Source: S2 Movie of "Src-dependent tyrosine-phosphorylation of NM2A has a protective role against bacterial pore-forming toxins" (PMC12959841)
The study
The authors study how host cells respond to bacterial pore-forming toxins, focusing on Src kinase and on tyrosine 158 (Tyr158) of the heavy chain of non-muscle myosin 2A (NM2A), a site near the ATPase domain. They use HeLa cells, C. elegans and purified proteins.

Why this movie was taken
It is an in vitro actin-gliding assay with no cells. Human NM2A heavy meromyosin fragments (HMM, GFP-Flag tagged, made in Sf9 insect cells with their light chains) are fixed on a coverslip, with ATP, at 25 °C. Bright lines are actin filaments labelled with rhodamine-phalloidin; the myosin is not shown. Three panels, left to right: WT; Y158F (cannot be phosphorylated at this site); Y158E (mimics permanent phosphorylation). Printed clock 0 to 119 s, one frame per second (the caption agrees; the methods say 5 s intervals). Scale bar 20 µm.

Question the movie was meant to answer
How do actin filaments move over each of the three myosin variants, and does their movement differ between variants?

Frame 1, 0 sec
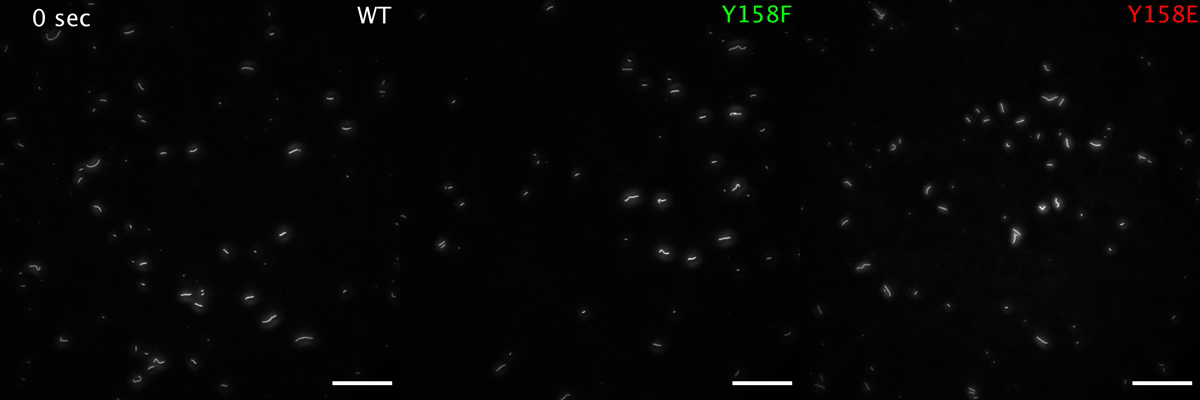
Here the motor is fixed and its track is free to move. NM2A HMM, a two-headed fragment with its light chains but too little tail to build bipolar filaments, is held on the glass, and actin filaments lie on top. Each head binds actin, releases phosphate and ADP while swinging its lever arm, then lets go when new ATP binds. Because heads step toward the barbed end, a working lawn should push each filament along its axis, pointed end first. In other gliding assays NM2A is slow, typically a fraction of a micrometre per second or less, and needs phosphorylated regulatory light chains. Phalloidin stabilises the actin, so displacement should reflect motor work rather than polymerisation.

The test is whether a negative charge at residue 158, near the ATPase site, alters that work: Y158F removes the phosphorylatable hydroxyl, while Y158E only approximates phosphotyrosine.

At 0 s all three surfaces hold scattered, mostly separate filaments, typically a few micrometres long, along with shorter fragments. Their sharp outlines suggest they are held close to the surface, so Y158E probably still captures actin. Several filaments, including some on Y158E, are bent or V-shaped, which could reflect multipoint attachment, motor-driven buckling or overlapping filaments. One frame cannot show whether any heads are cycling productively.

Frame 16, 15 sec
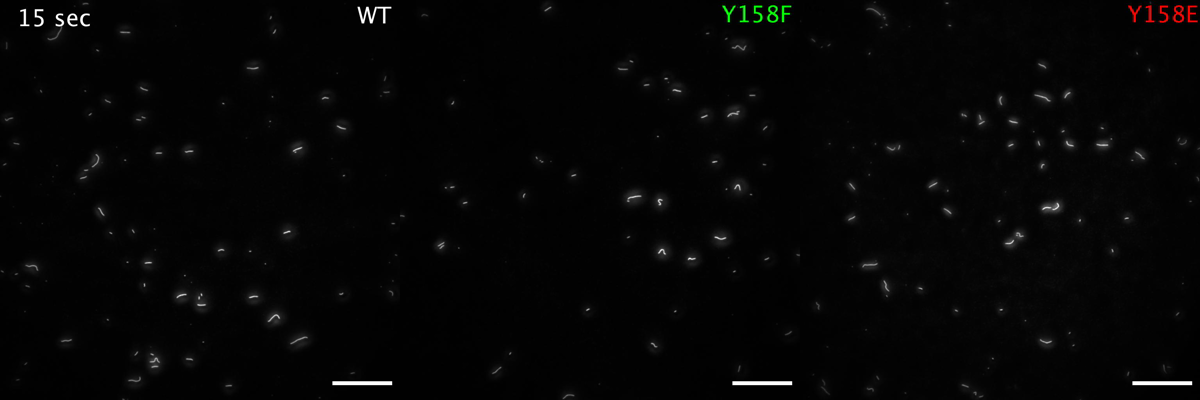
All three variants are working as motors: over 15 s, neighbouring filaments slide along their own axes in different directions, which stage drift or bulk flow would not produce. The leading ends take new paths, as expected when successive fixed heads pull on one filament.

A typical WT filament advances about 1.35 µm, roughly 0.09 µm/s. Y158F filaments cover only about half that, near 0.7 µm, while most Y158E filaments cover 1.3 to 2.2 µm. The phosphomimetic charge therefore does not block actin capture or the power stroke, and Y158E may even glide faster. Gliding speed depends partly on how long heads stay strongly bound, so quicker detachment (for instance faster ADP release) is one possibility, but head density or inactive, dragging heads could also differ.

On Y158E, a V-shaped filament straightens as it slides toward its neighbour, while another curls beside a short, nearly fixed fragment, probably because its front is held while heads behind keep pushing. This favours motor-driven bending for at least some of the bent filaments seen at 0 s.

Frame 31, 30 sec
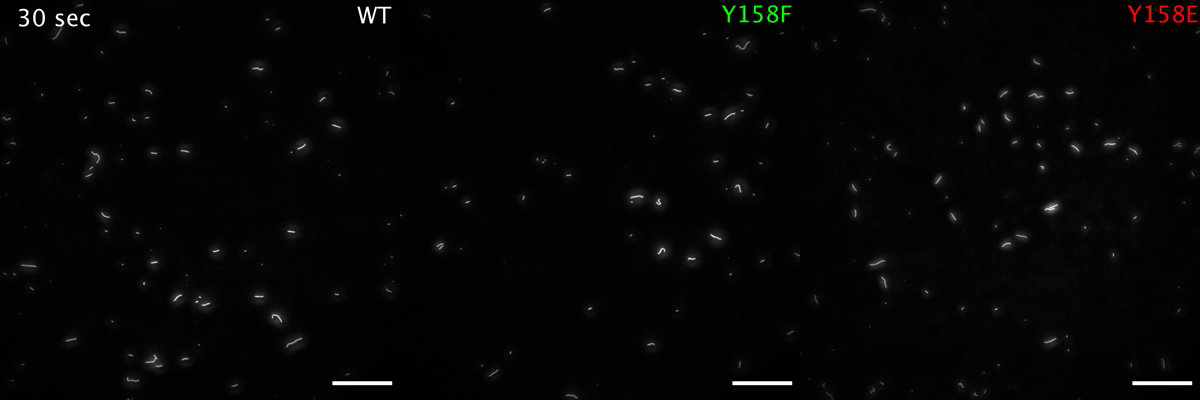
Each lawn keeps gliding its actin without an obvious slowdown, and the ranking from the first 15 s holds. Most WT filaments advance another 1.1 to 1.7 µm, Y158F filaments typically about 0.8 µm with several barely shifting, and most Y158E filaments 1.3 to 2.2 µm. Repetition of this difference makes a start-up effect unlikely, but cannot separate a faster cycle from differences in active head density or drag.

On Y158E, opposing motor forces become visible. One long filament starts nearly straight and advances while folding into a wave, so its rear is probably driven faster than its front, where some heads may release slowly. Nearby, a hooked filament uncurls as it and its neighbour slide alongside each other; the brighter patch is their overlap. Another curled filament straightens, sweeping over the short fragment beside it, while its neighbour bends into an arc. Bending is therefore reversible, and bent filaments are still being moved rather than permanently trapped.

On WT, a filament slides clear of a small fragment that already lay at its end at 0 s, so a piece left behind need not be a fresh break.

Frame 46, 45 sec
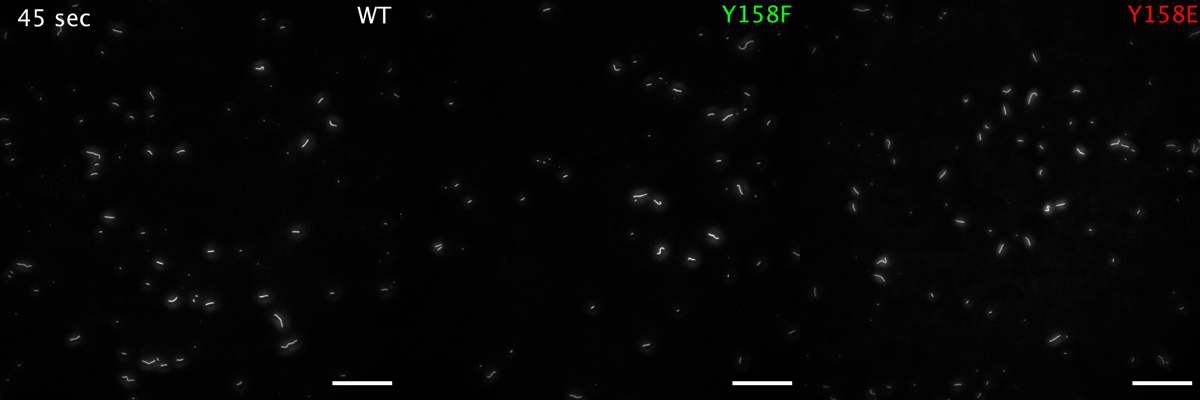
The three lawns keep their order: most WT filaments advance 1.2 to 1.5 µm, a typical Y158F filament about 0.75 µm, and most Y158E filaments 1.2 to 2.1 µm. On Y158F a hooked filament still straightens while a neighbour bends, so its heads are generating force even where net travel is small.

On Y158E, uneven pushing now deforms actin strongly. The wavy filament rears into an arch, then draws out into a hook as it follows a new path. Of the overlapping pair, one slides clear and straightens, while the other hardly advances and crumples into a tight S, probably because its leading end is held while heads behind keep driving. The front half of another long filament folds up in the same way as its rear keeps arriving.

Two Y158E filaments seem to lose a piece, but neither shows a break. The small piece left behind one was already a separate, nearly fixed fragment in the first 10 s, and the gap opening in the other separates two pieces that also lay apart at 0 s. Heads have carried filaments onto short fragments and off again. Stalled heads could supply the resistance that bends actin, so faster gliding need not mean that every Y158E head is active.

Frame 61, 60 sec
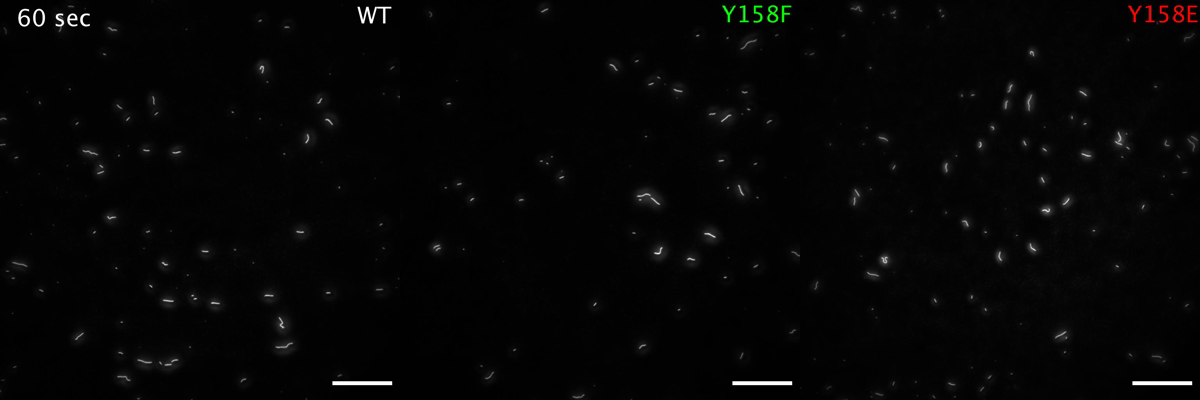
All three lawns keep gliding at about the same rates after a minute, so ATP depletion or progressive motor failure is not yet evident. Most WT filaments advance 1.2 to 1.6 µm, a typical Y158F filament about 0.7 µm, and most Y158E filaments 1.7 to 2.3 µm.

Motor-driven buckling is not special to Y158E. On WT, a gently curved filament folds into a zigzag near its leading end, while another, hooked filament draws out nearly straight, so WT heads also push against locally held actin. On Y158F, two filaments meet end to end and look like one; this is probably contact rather than joining.

On Y158E, the hooked filament draws out nearly straight as its front slides on, while another's leading end turns into a new hook. The crumpled S loosens into a smaller wave but hardly travels as its former partner glides away. The long filament whose front had folded goes further: it winds into a tight knot by about 54 s and nearly stops. Both suggest a few slow or inactive heads holding one spot, with active heads still working around it.

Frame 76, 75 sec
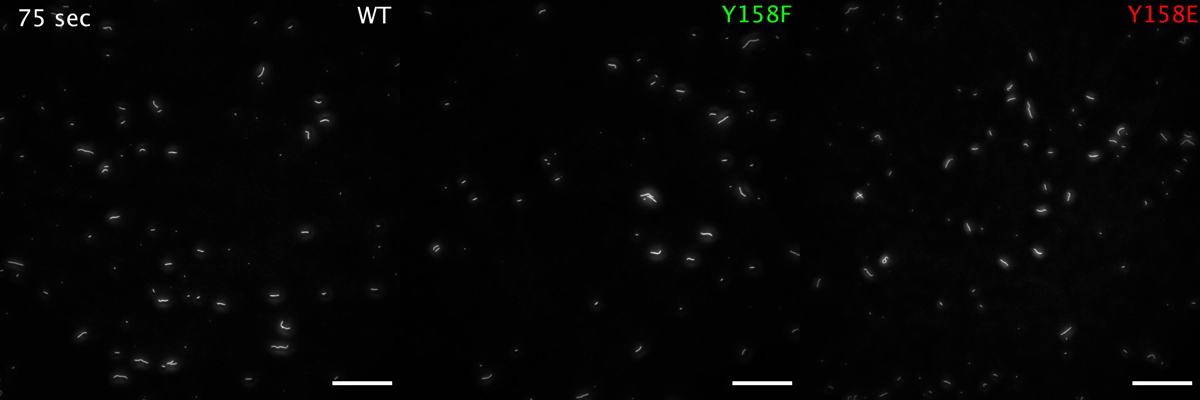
Each lawn keeps its pace and rank: most WT filaments advance 1.1 to 1.55 µm, a typical Y158F filament about 0.8 µm, and most Y158E filaments 1.4 to 2.1 µm. Motor output is therefore holding steady on all three surfaces.

The once-crumpled S on Y158E opens into a shallow wave and begins to travel. A slow head has probably released or been overpowered, letting the heads that had been bending the filament move it forward. Elsewhere on Y158E, one filament straightens and then kinks again within seconds, and another curls into a hook, consistent with brief, local resistance. The knotted filament, by contrast, stays coiled and moves almost nowhere for the whole interval, so some holds last much longer even on the fastest lawn. Two other Y158E filaments slide across each other and form a bright cross; this is overlap, with both still moving.

On WT, the zigzag opens into a hook whose corner stays where the filament first buckled. On Y158F, the two filaments that met end to end now fold into a shorter, brighter shape, probably by sliding alongside each other, which supports contact over joining.

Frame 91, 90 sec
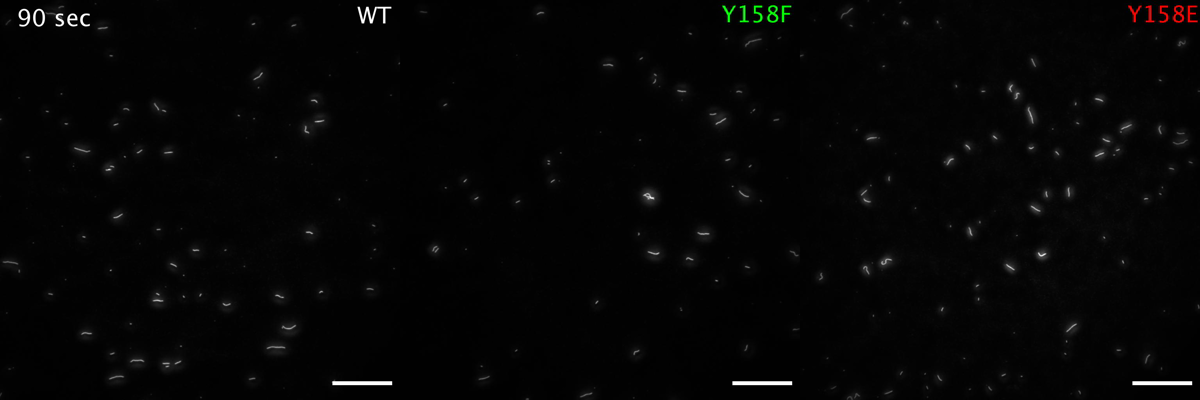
All three motor lawns still glide actin at 90 s without visible slowing, so ATP and active heads probably remain sufficient. Most WT filaments advance 1.1 to 1.55 µm, a typical Y158F filament about 0.8 µm, and most Y158E filaments 1.5 to 2.1 µm.

On Y158E, bending forms and relaxes on nearby filaments at the same time. A hook draws out straight within about 8 s, and a long filament loses the kink at its trailing end as the rest slides ahead, suggesting that forward heads pull the rear through. The knotted filament also unwinds into an open S after staying coiled for roughly 25 to 30 s, and the crossed pair slides apart intact. Meanwhile one shallow arc folds into a tight V and another filament crumples into an S, probably where heads drive against a locally slowed front. Resistance is therefore temporary, but it can last from seconds to about half a minute.

WT's hook also opens into a shallow arc. On Y158F, the paired filaments compact further with little net travel: their heads still generate force, but part of that work probably goes into folding and overlap.

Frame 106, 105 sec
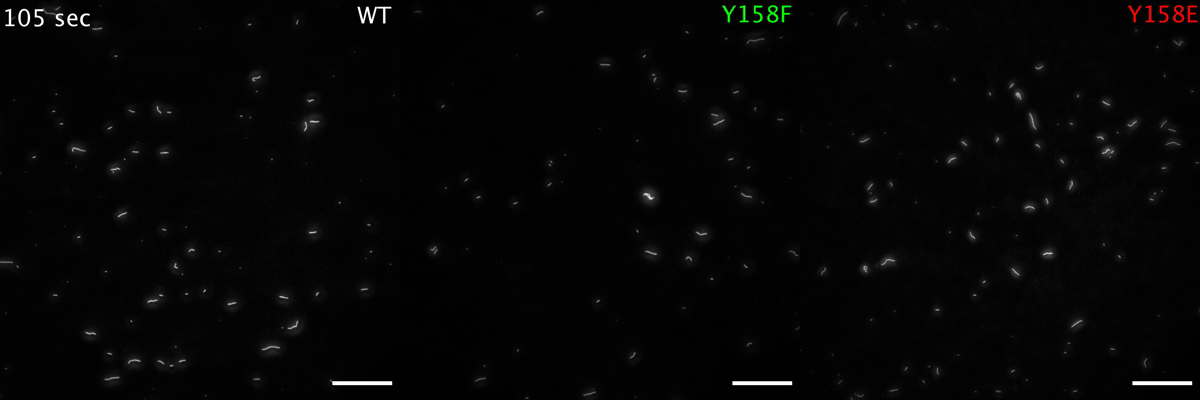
The three lawns keep their pace and rank at 105 s: most WT filaments advance 1.2 to 1.6 µm, a typical Y158F filament about 0.8 µm, and most Y158E filaments 1.6 to 2.3 µm. The Y158E advantage is therefore not fading as the assay runs.

On WT, motor force probably breaks a filament. The one that had buckled into a zigzag and then a hook pulls its rear through the spot where it was bent, and at 93 to 96 s a small piece stays there while the rest slides on. No fragment lay there before the filament arrived, so a held rear tip, torn off by forward heads, fits best.

On Y158E, the tight V formed in the last interval opens almost straight within about 8 s and slides on, so its front was held only briefly, probably until a slow head let go. The S-shaped filament instead folds into a tight clump. A nearly straight filament hooks, and another bows into an arc while still advancing. One filament slides into two short fragments and bends where they meet; overlap could account for part of that shape.

Other WT filaments develop new bends. On Y158F, the folded pair loosens into a wave but hardly travels, so its compaction was reversible and heads are probably still working against local resistance.

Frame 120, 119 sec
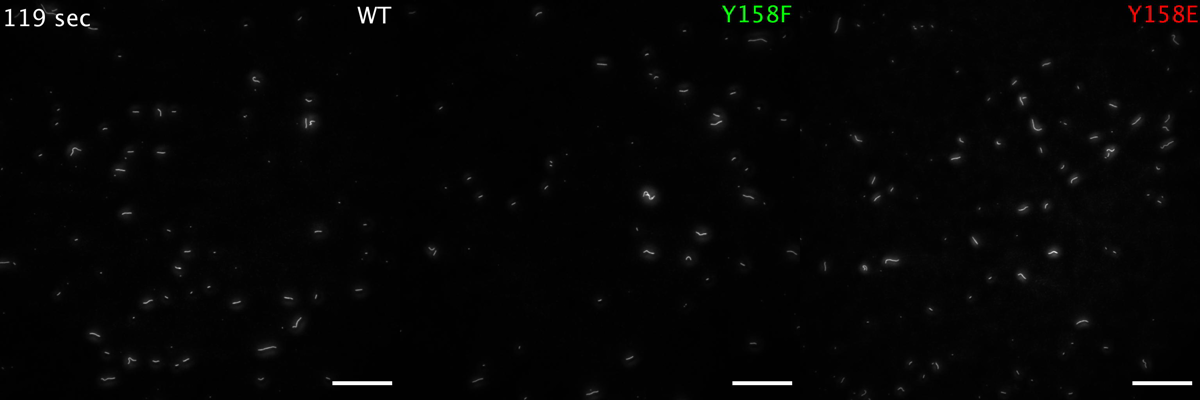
The three motor lawns keep cycling to the end of the movie with the same ranking. In the last 14 s most WT filaments advance 0.9 to 1.5 µm, a typical Y158F filament about 0.7 µm, and most Y158E filaments 1.4 to 2.0 µm.

WT heads now relieve several bends: one arc straightens within about 5 s and slides on, a tight hook gradually opens, and the longest arched filament flattens. Others bend more sharply, so local holds still form and release. On Y158E, a long, nearly straight filament becomes L-shaped as its leading end turns along a new path. On Y158F, the folded pair contorts again with almost no travel.

Over two minutes, a negative charge at residue 158 goes with faster gliding (typically about 0.135 µm/s, against 0.10 on WT and 0.06 on Y158F), without visible loss of actin capture. Slower Y158F gliding is harder to attribute to lost phosphorylation, because Tyr158 phosphorylation of this WT protein is not shown. The missing hydroxyl itself, or differences in active-head density, could contribute.

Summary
Surface-bound NM2A HMM heads cycle through ATP hydrolysis and step toward the barbed end, so phalloidin-stabilised filaments should glide lengthwise, pointed end first, over a fixed motor lawn. Within 15 s, neighbouring filaments slide along their own axes in different directions on all three variants, so the movement is motor work rather than drift. Gliding continues to 119 s without visible slowing, so ATP and active heads probably remain sufficient.

Local resistance appears throughout. On Y158E, a filament folds into a wave by 30 s, and another crumples by 45 s, then loosens and travels by 75 s. A third winds into a knot by about 54 s, hardly moves, and unwinds only after 78 to 81 s. A WT filament folds into a zigzag by 60 s, opens, and leaves a small piece behind at 93 to 96 s. On Y158F, two filaments meet end to end by 60 s, compact by 90 s, and keep contorting with almost no travel. Heads driving against a temporarily held front probably cause this.

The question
All three variants move actin, and their speeds differ: Y158E is fastest, WT intermediate and Y158F slowest. Typical path speeds are about 0.135, 0.10 and 0.06 µm/s, so a filament followed throughout covers about 14 to 17 µm on Y158E, 11 to 13 µm on WT and 5 to 9 µm on Y158F in 119 s. Y158F is also the most uneven: its slowest filaments nearly stall at 0.01 to 0.03 µm/s, while its fastest approach the WT rate. The ranking holds in every 15 s interval, and speed does not clearly depend on filament size on any surface.

The movie answers partly: within these fields the ranking is clear, but it shows one field per variant, with no repeat preparations and no measure of active-head density. If frames were really 5 s apart, speeds would be fivefold lower with the same ranking. The cause, and whether Y158E reproduces phosphotyrosine, remain open.

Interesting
1. Filaments bend and straighten on all three lawns, often within seconds, but one Y158E filament stays knotted for about 25 to 30 s. Slow or inactive heads may hold the front while others push; in other gliding assays ATP-insensitive heads are known obstacles to sliding (PMC6494787). I am confident that bending is reversible, moderately that heads cause it. Test: block inactive heads with unlabelled actin, vary head density, and image labelled HMM alongside actin. Removing them by spinning down with actin can itself lower sliding speed (PMC6494787), so controls must be treated alike.

2. A WT filament appears to break at the spot where it had buckled. Motor forces fragment actin in other HMM gliding assays (PMC7948409), but photodamage could contribute. Confidence is moderate for the break and low for its cause. Two Y158E filaments that seem to lose pieces at 33 to 40 s only slide off fragments already separate early on, so the movie does not show that faster heads sever more. Test: count breaks per distance travelled, at several light doses and head densities.

3. Y158F glides at about 60% of the WT speed, with some filaments nearly stalled. The tyrosine hydroxyl itself might support the cycle, WT might be partly phosphorylated in Sf9 cells, or fewer Y158F heads might be active. I am fairly sure of the slowing, not its cause. Test: mass spectrometry of Tyr158, phosphatase-treated WT, light-chain phosphorylation checks, and ADP-release and actin-activated ATPase measurements.

